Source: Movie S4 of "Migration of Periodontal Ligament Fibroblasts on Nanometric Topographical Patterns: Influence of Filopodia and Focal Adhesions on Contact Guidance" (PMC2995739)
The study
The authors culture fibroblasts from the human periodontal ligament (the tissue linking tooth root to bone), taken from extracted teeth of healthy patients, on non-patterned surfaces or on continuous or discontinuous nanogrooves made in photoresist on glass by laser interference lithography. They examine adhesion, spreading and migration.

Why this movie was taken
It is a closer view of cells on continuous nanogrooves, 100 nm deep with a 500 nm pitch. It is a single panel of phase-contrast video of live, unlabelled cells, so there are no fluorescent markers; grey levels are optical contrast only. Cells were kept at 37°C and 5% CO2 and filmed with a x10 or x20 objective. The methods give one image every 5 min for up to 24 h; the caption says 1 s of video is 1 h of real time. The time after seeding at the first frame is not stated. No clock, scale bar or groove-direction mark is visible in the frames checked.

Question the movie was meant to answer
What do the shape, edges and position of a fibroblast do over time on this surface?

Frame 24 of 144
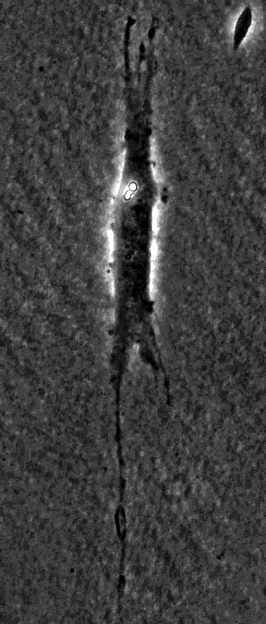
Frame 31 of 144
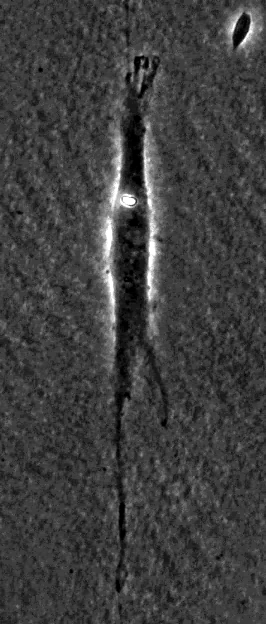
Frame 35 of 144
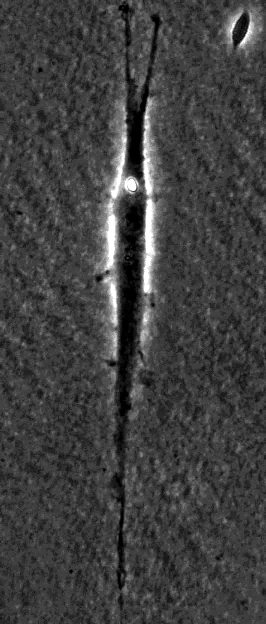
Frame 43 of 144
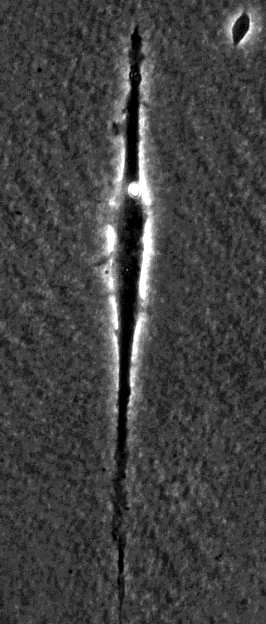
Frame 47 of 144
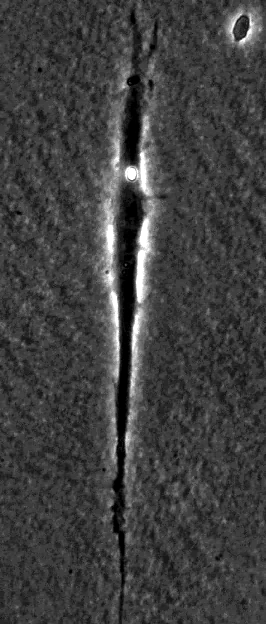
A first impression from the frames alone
Collapse and regrowth cycle that repeatedly rebuilds a two-pronged fork in nearly the same places. Seen: paired processes occur at frames 24-29, 33-37 and 47-54, each time as one axial prong and one slightly splayed prong in similar substrate positions. A faint line remains ahead of the retracted end at frame 31 before regrowth. Collapses are spaced by roughly 35-70 min. Established: retraction fibres can keep adhesions and guide re-spreading. Inference: the surface or residual membrane may act as a spatial memory, with build-up and release of contraction setting a rough rhythm. Only four collapses are available, so periodicity is not shown.

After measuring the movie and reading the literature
A retracted cell arm regrew along one line
In one fibroblast on nanogrooves, a thin side arm was pulled in and grew back three times, two of them on nearly its earlier line, but the two-armed fork was not cleanly rebuilt and one cell cannot show whether grooves, leftover traces or cell shape set the line.

The tests that would settle the cause cannot be run on these data: no label shows membrane, integrins or matrix, no contraction inhibitor was used, and no flat-surface control was informative. The one residue test possible was negative. What follows is a description of one cell.

The first reader saw one end of a spreading fibroblast collapse and rebuild a two-pronged fork in nearly the same places. After removing stage drift, part of this holds.

The right-hand prong occurs in four episodes, lost at about frames 30, 41, 55 and 61, and grows outward from the cell each time. Two of its three regrowths ran close to an earlier line: at y=15, rounds 2 to 4 lie at 157.3, 156.9 and 156.4 px. Round 1 lay at 152.0, so the first regrowth took a different line. The prong also slides by about 3 px within round 3, and each later regrowth started 1.5 to 2.3 px from the line just vacated, which speaks against a precise track.

The fork as a whole was not cleanly rebuilt in any of the three rounds. The left prong is an unbroken line from frame 22 to 37, so the faint line noted at frame 31 is an intact thread that thickened again. In round 3 its counterpart came mostly from the central tip, although its far part returned to x about 127. In round 4 the second prong was central.

Whether the overlap beats chance depends on the null: 0.02 to 0.10 for wide placement, 0.07 to 0.22 for growth from a fixed shoulder with 5-degree scatter. These nulls were chosen after looking. The vacated right track shows only weak dark scores within noise, while the thin left thread was clear. Losses are 55, 70 and 30 min apart, only two of four are abrupt, and the tail does not respond; a rhythm is not supported.

No fork rebuilt in place was found in the few cells inspected in the other three movies. One S2 process re-extended on its old row, but its later track shifted. One S3 process re-covered islands it had left.

The paper describes many end processes with one dominating, and Figure 7B shows stills of this cell, without path re-use. PMC8257581 is the nearest precedent for memory; PMC5662575 for guidance of single protrusions. My reading is guided regrowth from a stable shoulder (about 60%), inferred; an unseen trace remains possible (15-20%).

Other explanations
1. Regrowth on an invisible membrane, adhesion or matrix trace (about 20%). For: rounds 2-4 agree within 0.9 px at y=15; the left thread persists and thickens again, which is re-use of a visible, intact fibre; S3 islands later re-covered; footprints are established for MDCK cells (PMC8257581). Against: no trace detected on the vacated right track (weak dark scores, under 1.3 SD); round 1 did not set the round 2 line; regrowths start 1.5-2.3 px off the line just vacated. Phase contrast could miss adhesions or matrix, and the cell halo disturbs the score.
2. A local surface feature that captures the prong (about 12%). For: x about 156-157 at y=15 in rounds 2-4. Against: no static dark line before or after (frames 3-16: +1.2; 64-72: -1.4, null SD 6.8); groove or defect not resolved.
3. A true rhythm of contraction build-up and release (about 5%, a separate question from path). For: two abrupt losses. Against: 2 of 4 losses are not abrupt; intervals 55, 70, 30 min; only three intervals; left and right prongs are lost at different times; no tail change.
4. Drift, spliced or repeated frames (<2%): excluded.

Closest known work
Nearest: PMC8257581 (opened, passages): MDCK cells on printed lines leave long-lived footprints with fibronectin and laminin and turn back over visited ground. Same idea of surface memory; differs in cell type, in acting on whole-cell movement and in having direct tests. What is left as new here is only the description that one fibroblast prong regrew close to an earlier line in 2 of 3 regrowths, with no mechanism.
PMC2995739 (source, opened): same cell; end filopodia come and go and one dominates; no re-use of a line.
PMC5662575 (opened, passages): individual protrusions guided by aligned fibres, even with myosin II inhibited; explains direction without memory; no path re-use test.
PMC4167701 (opened, passages): fibroblast filopodia adhesions overrun in lamellipodial cycles of about a minute, on fibronectin-coated glass or soft gel.
PMC5651867 (opened, passages): filopodia extend in repeated cycles but change direction.
PMC8942371, PMC11378911: search openings only: Rac/Rho protrusion-retraction cycles.
Searches gave no direct match; they cover titles and abstracts of open papers only.

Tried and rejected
Averaging gap frames to find a residue on the right track: nothing beyond the offset null, though the score found the thin left thread. Fourier transform for groove direction: no usable signal. Bead tracking as a contraction readout: the detector jumped to halos (e.g. frames 52, 59, 60) and was not used. Automatic tops for left and middle windows mix with the cell body; only the right ones were used. Tail response to collapse: none. Chance test: result depends on the null (0.019 to 0.22), so it is not used as proof. A population test of path re-use in S1-S3 was not done; views are coarse and cells move.

